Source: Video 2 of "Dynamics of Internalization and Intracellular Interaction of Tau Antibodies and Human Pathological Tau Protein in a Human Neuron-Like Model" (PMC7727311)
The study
The authors differentiate human SH-SY5Y neuroblastoma cells with retinoic acid and BDNF into neuron-like cells, give them tau from human brain enriched for paired helical filaments (PHF), and follow tau antibodies added afterwards.

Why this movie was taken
It is the 6B2 tau antibody case; companion movies use another tau antibody, 4E6, or a non-specific control IgG1. Cells were pre-incubated with 50 μg/mL Alexa Fluor 488-tagged PHF (green) for 16 h, washed, and stained with Hoechst (nuclei, blue). Then 20 μg/mL 6B2 tagged with CypHer5E (red) was added within the first 5 min of observation; this pH-sensitive dye is meant to fluoresce only in acidic compartments such as endosomes or lysosomes. Fluorescence is merged with brightfield (grey) in a single panel. 60x oil lens; imaged every 5 min for up to about 150 min. No clock or scale bar is visible, and the exact time of each of the 37 frames is unsure.

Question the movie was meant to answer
Does 6B2 signal appear in the cells, when and where, and how does its position relate to that of the PHF?

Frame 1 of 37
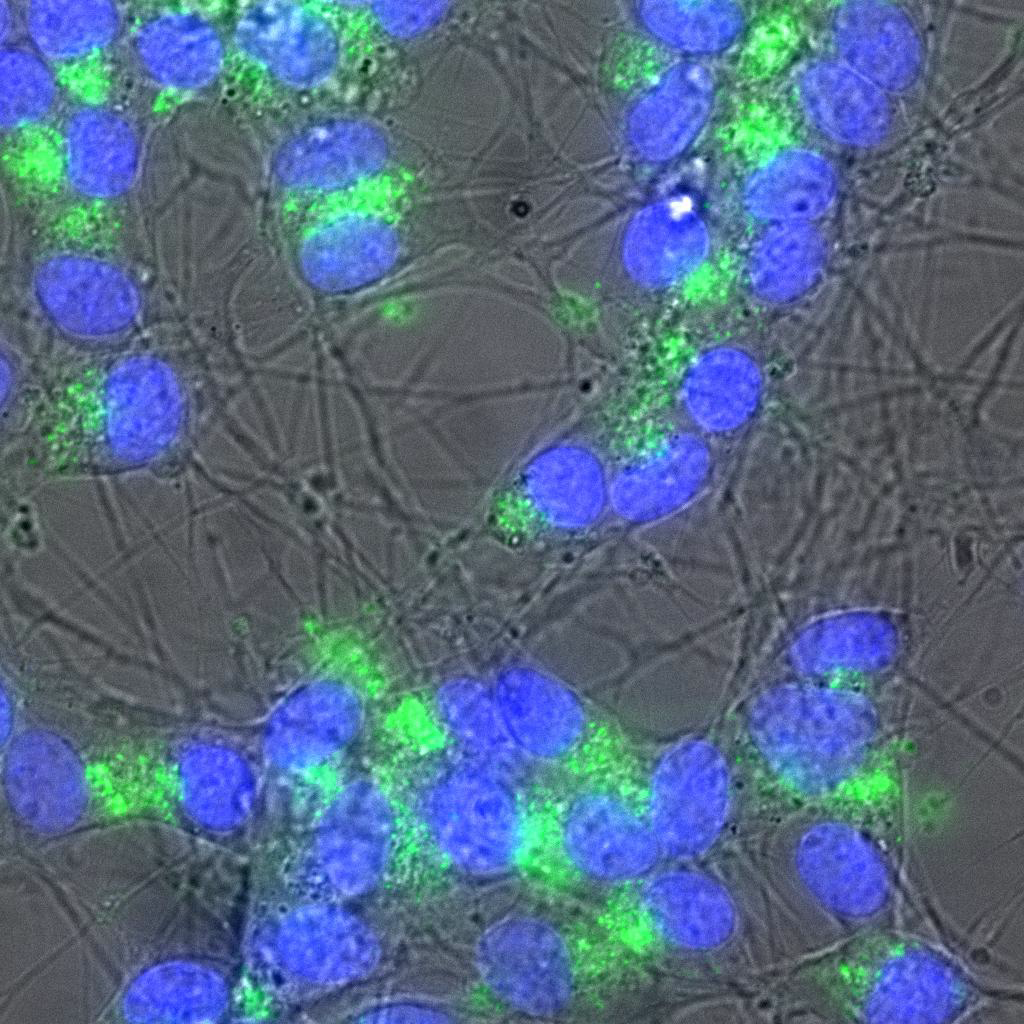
These neuron-like SH-SY5Y cells have already taken in much of the PHF-tau they were fed overnight and now hold it in the cell body. Their somata cluster, sending out a mesh of thin, crossing neurites, and nearly all the Hoechst-stained nuclei are smooth ovals with no mitotic figures, as expected of a largely differentiated, viable culture. In other work, tau aggregates enter neurons by endocytosis or macropinocytosis, often after binding heparan sulphate proteoglycans, and then move inward to late endosomes and lysosomes, which gather beside the nucleus. The PHF fits that route: it forms puncta and dense clumps packed to one side of nuclei, while most neurites carry little. A few patches lie away from any nucleus, perhaps in processes, out-of-focus cytoplasm or surface-bound material. Alexa 488 does not report acidification, so the compartment's identity is still inferred.

The experiment asks whether 6B2, added from outside, can reach this stored tau. Antibody could enter by fluid-phase uptake, receptors or binding to surface tau, but CypHer5E should brighten only once it reaches an acidic compartment. No CypHer5E signal is evident yet, so any 6B2 already present is outside, not yet acidified or too sparse to detect.

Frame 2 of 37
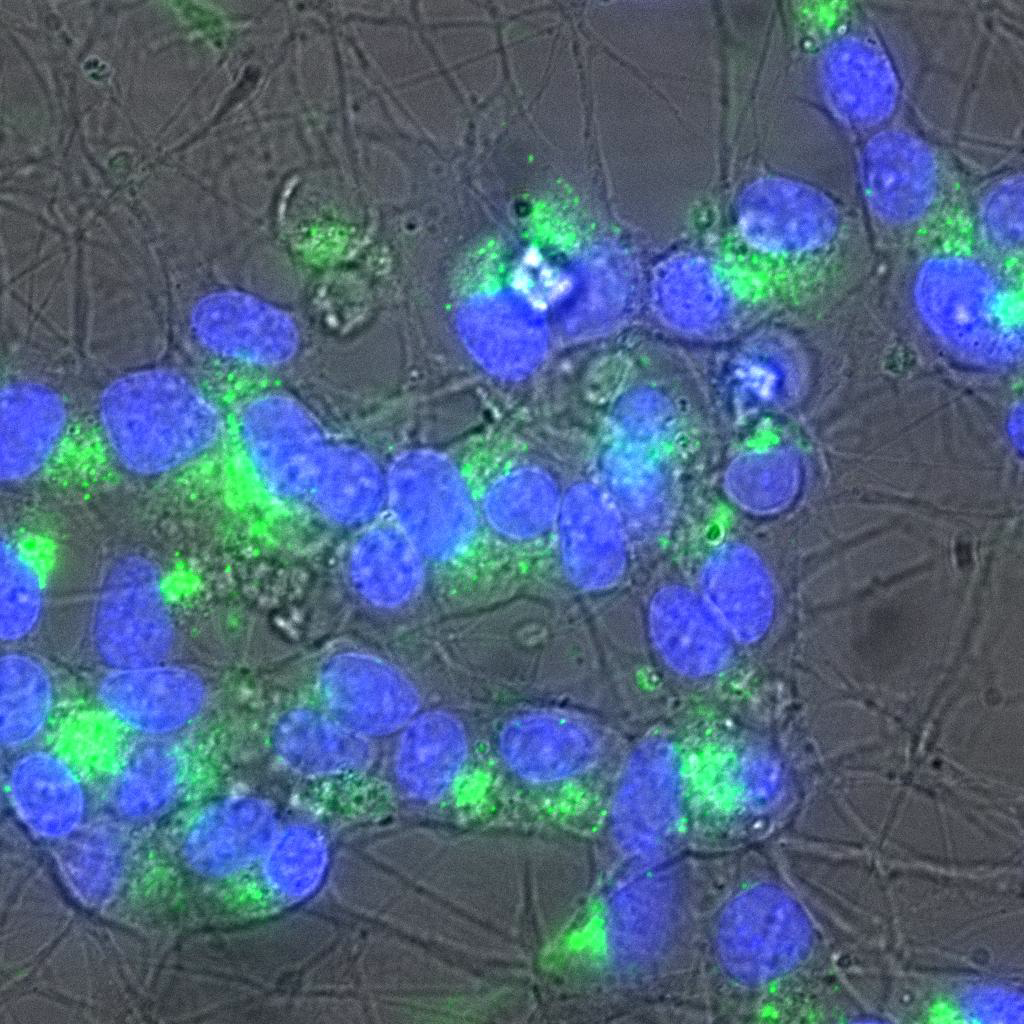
This frame shows a different group of cells, so the new arrangement comes from a change of field, not from migration or tau transport; no cell can be followed across the interval. It works instead as a second sample of the same culture, and the PHF is organised the same way: these somata also hold it as dense juxtanuclear clumps with scattered puncta, while neurites carry little. That strengthens the idea that inward trafficking and perinuclear storage are general here.

The cells are not uniform, though. Some cytoplasm is packed with granules or vacuoles containing little PHF, so not every vesicle receives the cargo. A few rounded, refractile bodies, one holding PHF but no clear nucleus, may be stressed or dying cells or debris.

CypHer5E shows no convincing 6B2 accumulation. One barely visible speck near a PHF clump is too faint to count, so detectable antibody delivery to acidic compartments is not established yet.

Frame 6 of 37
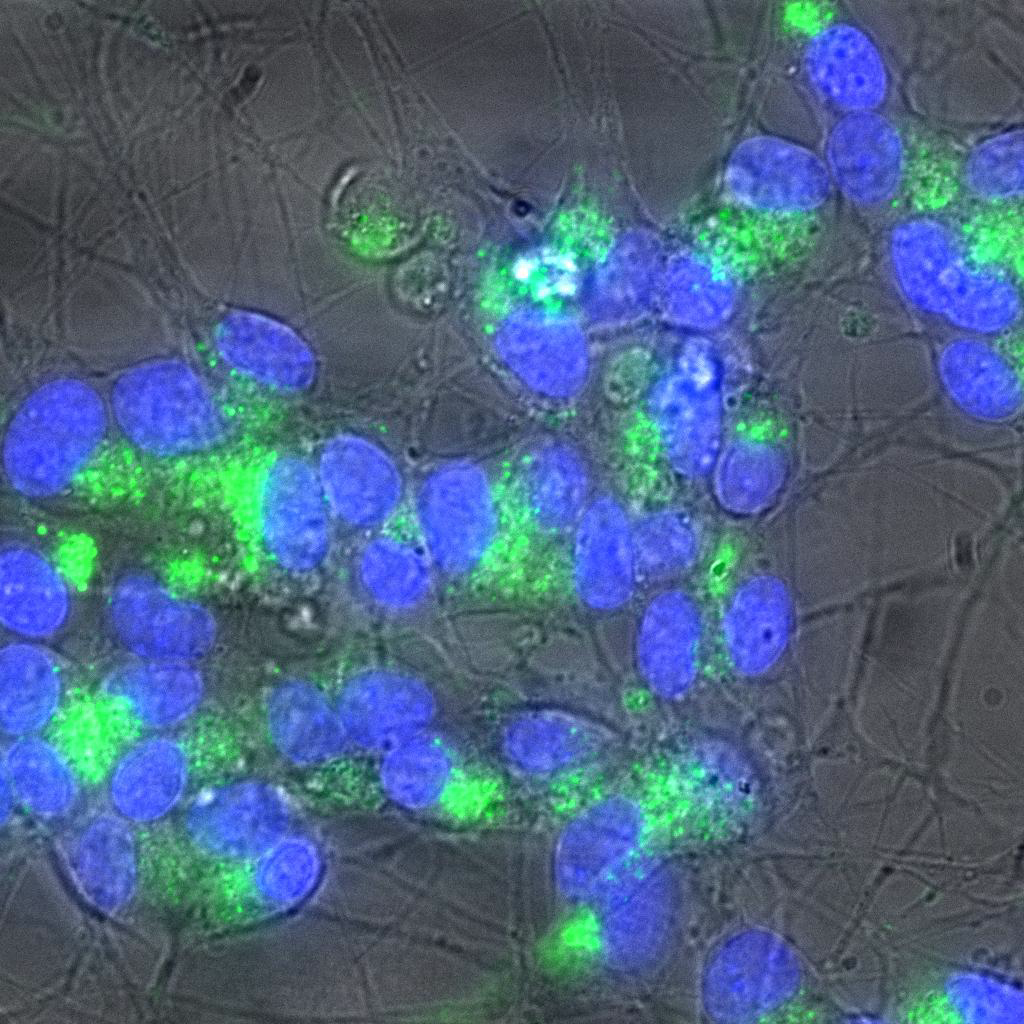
These cells are rearranging their crowded bodies while keeping their PHF in place beside the nucleus. Neighbouring somata shift by different amounts and in different directions, so they must be moving themselves, not only drifting with the stage. Next to the rounded cell with bright Hoechst-stained clumps, a nucleus that had overlapped a PHF patch now lies elongated beside it, and the right-hand nucleus has become indented next to its PHF store. Actomyosin and microtubule forces, with crowding by neighbours, probably push and turn these nuclei.

The PHF travels with its soma: puncta reshuffle within most clumps, but they neither disperse into neurites nor clearly fade. That suits retention in perinuclear endolysosomes, with little visible clearance in this interval. PHF also keeps rimming one dark, vacuole-like structure.

CypHer5E still gives no convincing 6B2 signal. The bright white patches were already present, so they are better explained by Hoechst and refractile material than by antibody arrival.

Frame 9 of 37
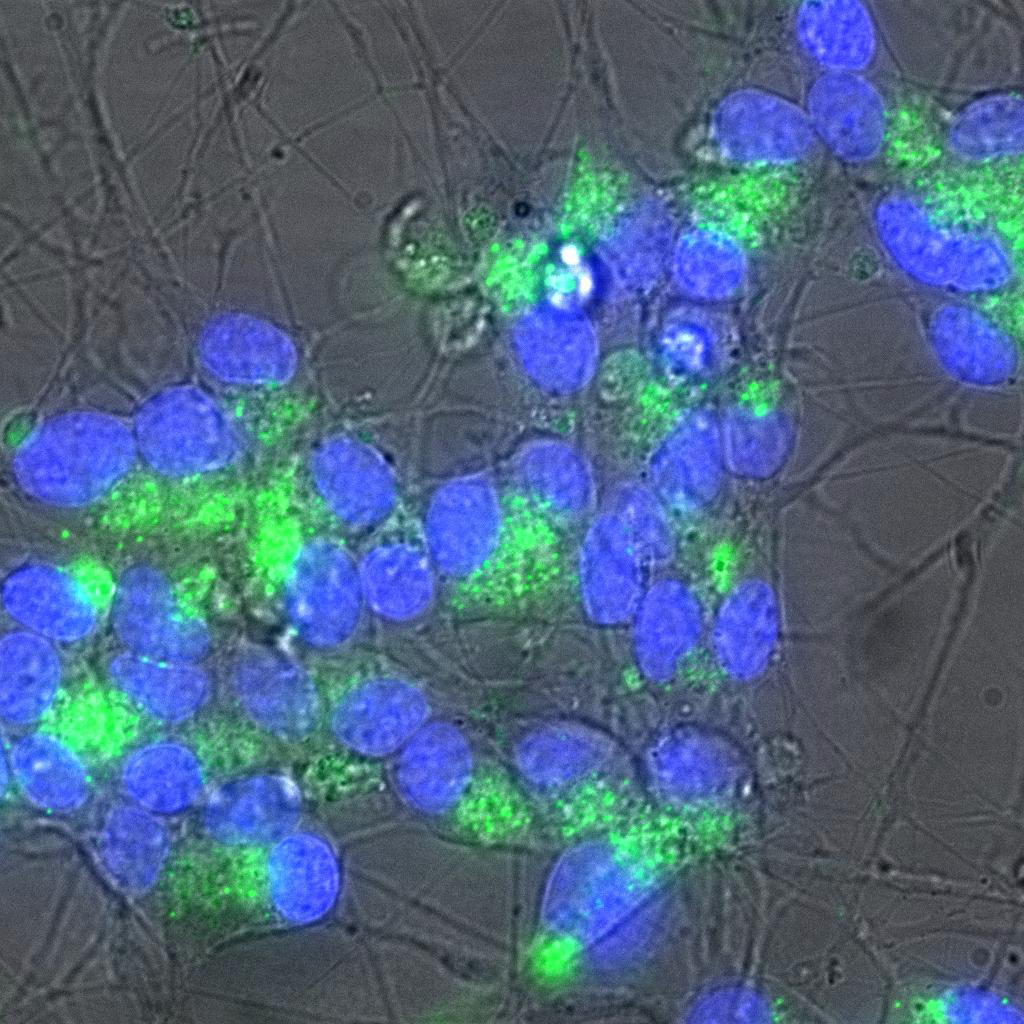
The cells keep sorting nucleus from PHF store within each soma, while one or two bodies among them look increasingly like dying cells. In the lower soma where PHF had obscured a faint nucleus, a clear oval nucleus now sits with the puncta gathered along one side. In the left cluster, a nucleus slides along its dense PHF clump, ending with the clump near one pole. Nuclear movement and rotation probably drive this, although focal shifts could contribute.

A small round body with bright Hoechst-stained clumps has separated from the oval nucleus it overlapped, and the bright patch above it has become compact and refractile. Chromatin condensation, as in apoptosis, is likely; a dead cell or fragment resting on the layer is also possible. Most neighbouring nuclei remain smooth, so this is local.

CypHer5E still shows no convincing 6B2 signal, so detectable antibody has not reached acidic compartments, even in PHF-rich cells.

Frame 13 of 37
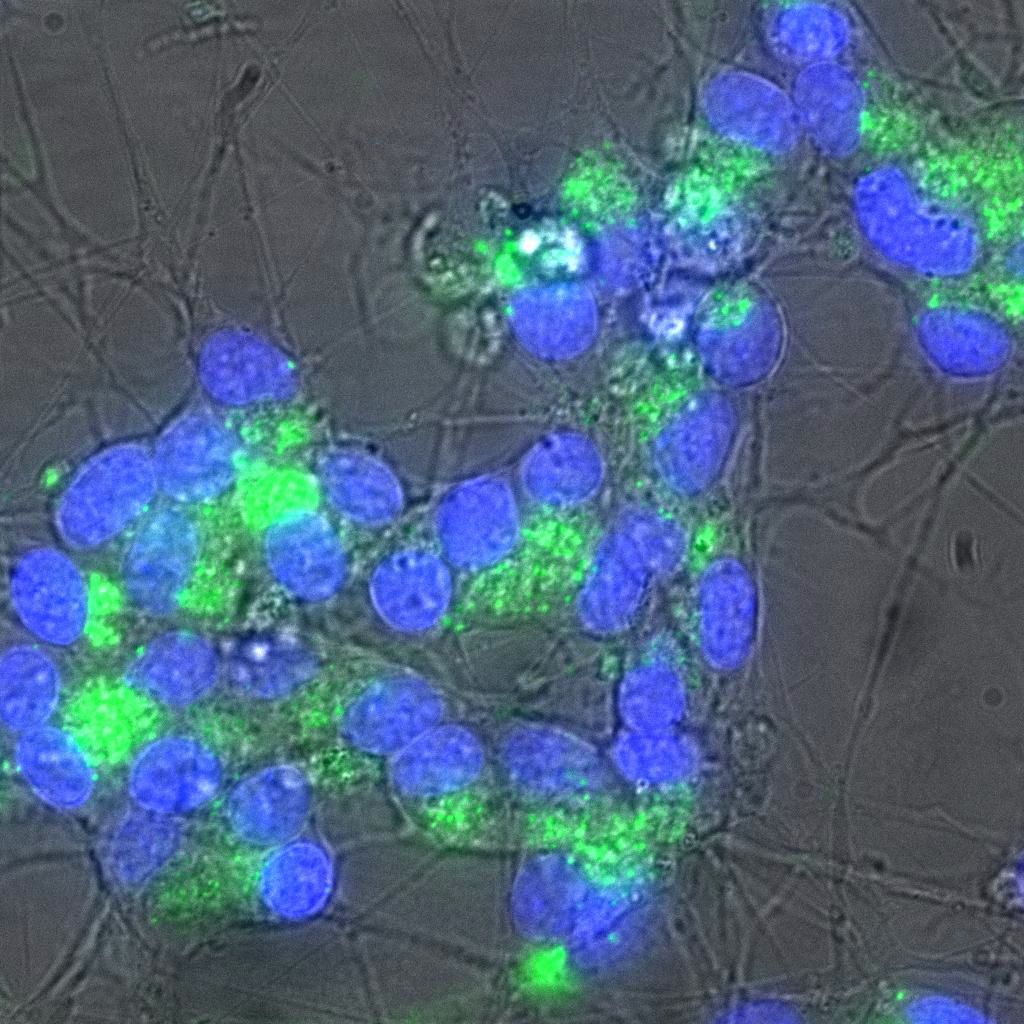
Refractile material now covers one nucleus in the group around the dying-looking bodies, while a neighbour migrates toward it with its PHF. The oval nucleus below the upper PHF patch dims beneath a granular, refractile dome, so its outline is lost; overlying debris, a rounded cell at another height or early degeneration could each do this, and its fate cannot be read yet. The adjacent body with Hoechst-stained clumps becomes irregular. The compact bright patch separates into several pieces again, as at the start of this field, beside PHF gathered into globules, so it looks like loose refractile material turning or changing focus more than steady fragmentation. Apoptosis remains possible for the Hoechst-bright body, with PHF load, antibody, Hoechst or illumination as untested causes.

The nearby cell moves steadily, its PHF store ahead of or over the nucleus, so cargo and nucleus relocate together. In the left cluster, a dense PHF store shifts over its turning nucleus and becomes rounder, probably as its endolysosomes are regrouped.

CypHer5E still reveals no convincing acidified 6B2, even around the refractile bodies.

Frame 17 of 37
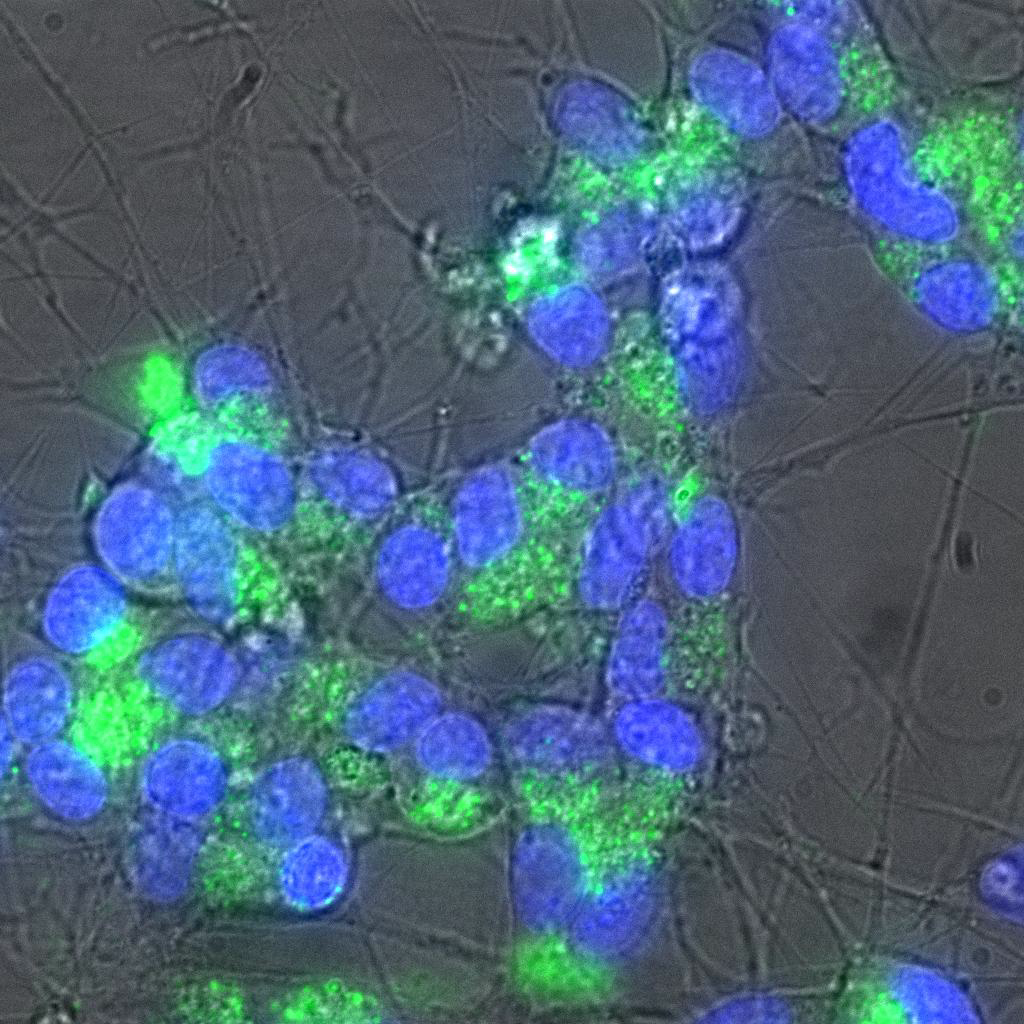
The cells are carrying concentrated PHF across the cluster rather than dispersing or clearing it. In the left cluster, one dense store stretches, passes over a neighbouring nucleus and reaches the cluster's outer margin, ending in two lobes, one blurred and probably out of focus. The store advances progressively and stays dense, as if one soma were squeezing over its neighbours with its endolysosomes aboard; hand-over between cells is possible but not shown. Adjacent nuclei turn and shift as it leaves, while neurites on the bare substrate barely move, so this is cell motion.

In the upper group, the PHF-bearing migrating cell slides up among the cells around the refractile bodies, its nucleus passing ahead of its PHF store as the cell turns. A smooth nucleus now lies where granular material had covered one, so no nucleus is shown to have disintegrated there; whether it was uncovered or replaced by the arriving cell is unclear. The adjacent body with Hoechst-bright clumps still looks abnormal, though it now overlies a smooth nucleus.

CypHer5E still shows no convincing signal, so even mobile, PHF-rich cells hold no detectable acidified 6B2.

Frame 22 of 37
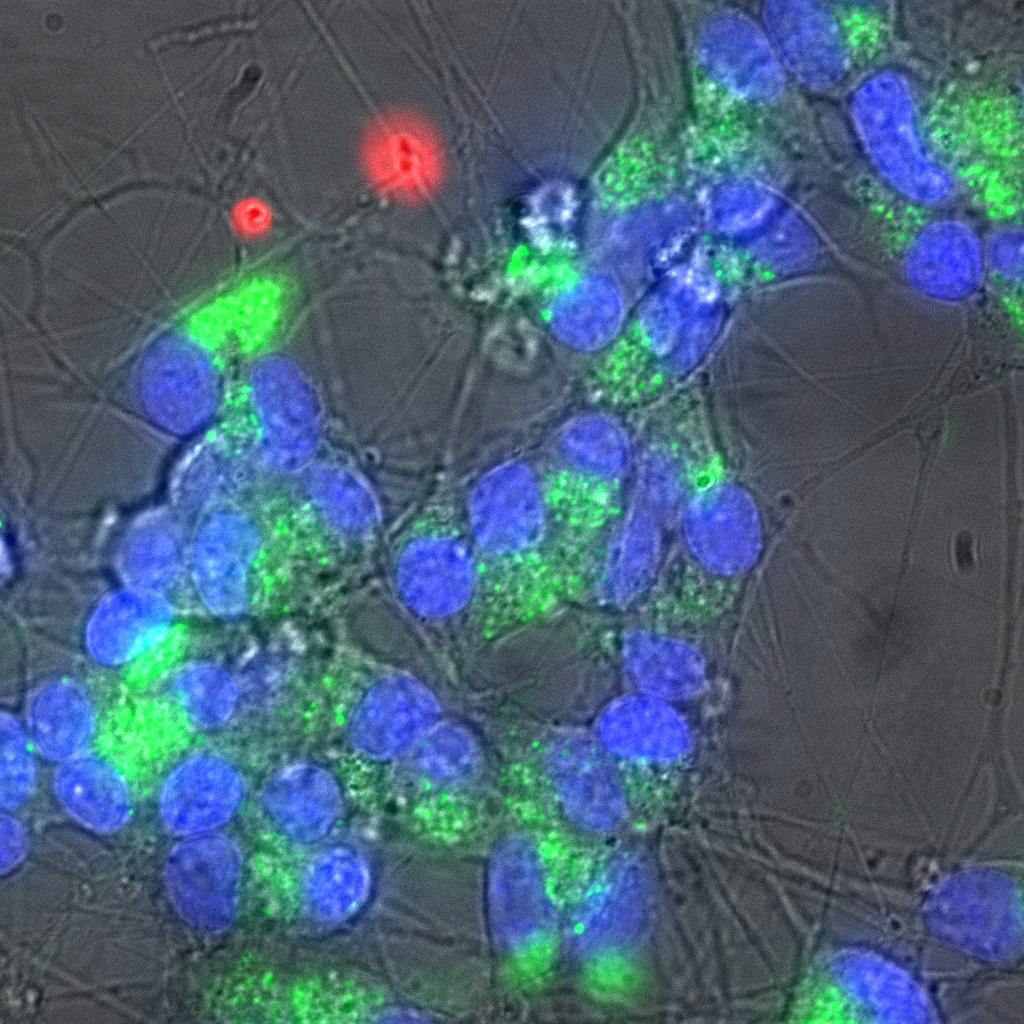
CypHer5E signal appears for the first time, but on two bodies outside the cells rather than in PHF stores. They arrive abruptly at frame 20, absent one frame earlier, over neurite-covered substrate between the cell groups, each up to several micrometres across, with no nucleus or PHF of their own. They shift independently of the neurites, one blurring as the other sharpens, so they are probably loose material at different heights. Antibody or dye aggregates, or antibody-coated debris, are plausible; concentrated CypHer5E may fluoresce without strong acidity, and an acidic cell remnant is also possible. They do not show neuronal uptake: no soma yet contains convincing acidified 6B2.

The left cluster's migrating cell now projects past its neighbours. Its lobes of PHF gather into one wedge-shaped store, a faint PHF-bearing process extends ahead, and a nucleus follows directly behind. This strengthens whole-cell migration over hand-over, with cytoskeletal pulling probably positioning the endolysosomes ahead of the nucleus. PHF elsewhere remains juxtanuclear, without obvious clearance.

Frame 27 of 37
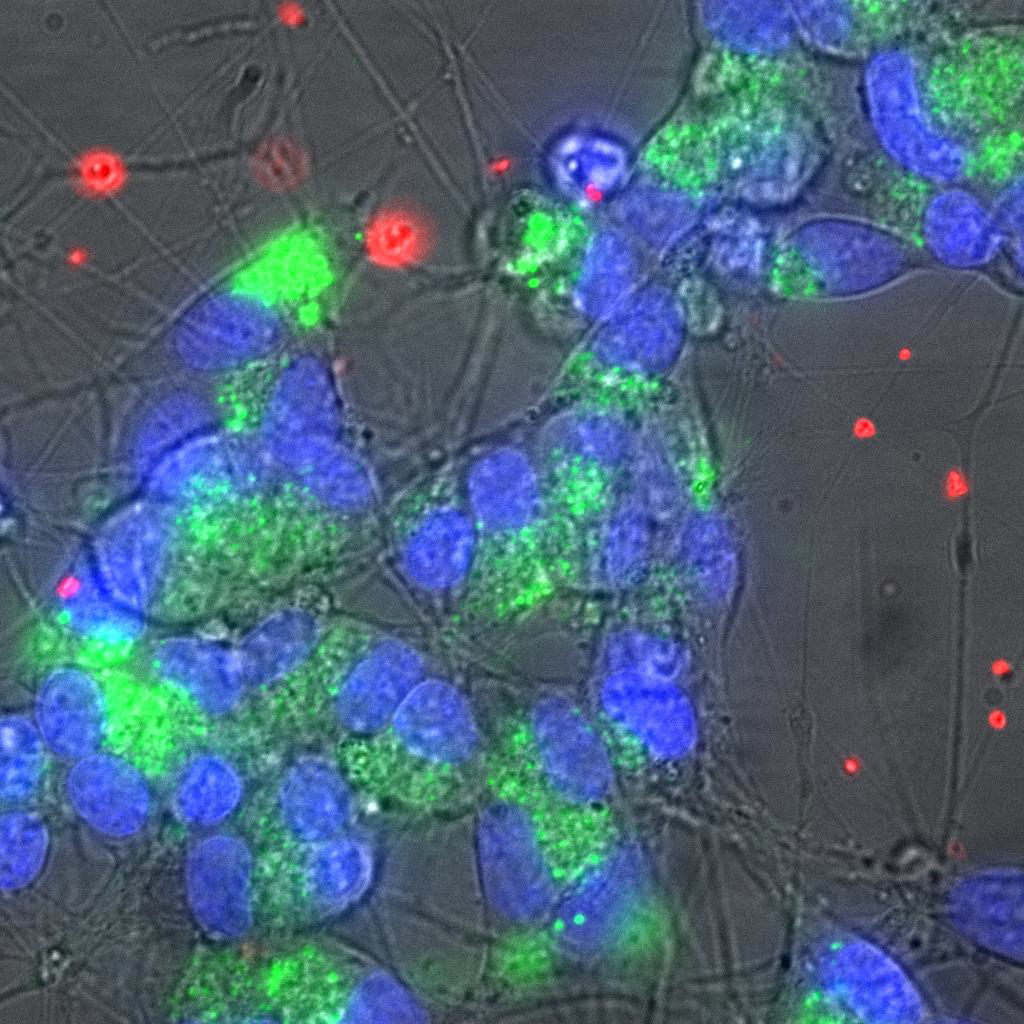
6B2 now reaches some cell margins, but most of its CypHer5E signal still lies outside somata. Signal-bearing bodies multiply from two to more than a dozen, mainly over bare substrate and neurites and at differing focal depths. That favours settling antibody or dye aggregates, perhaps with coated debris; the companion movie with non-specific IgG1 also gathers such bodies, so they do not require tau binding, and brightness alone cannot prove acidification here. One speck reaches the Hoechst-bright refractile body at frame 24 and stays. At the left cluster's edge, an orange-tinged fleck overlaps a small PHF outpost in frame 25, and in the next two frames a compact CypHer5E body sits at the nuclear edge clear of PHF. Whether fleck and body are the same object is unsure, and both could be surface-bound or newly engulfed. The PHF-rich somata otherwise remain without convincing antibody signal.

The refractile body rounds up around bright chromatin clumps, strengthening the dying-cell reading. Nearby, a cell stretches into a spindle and moves outward with PHF behind its nucleus, whereas the left migrating cell keeps its store ahead. Endolysosome position therefore probably reflects each cell's polarity and crowding, not one fixed leading arrangement.

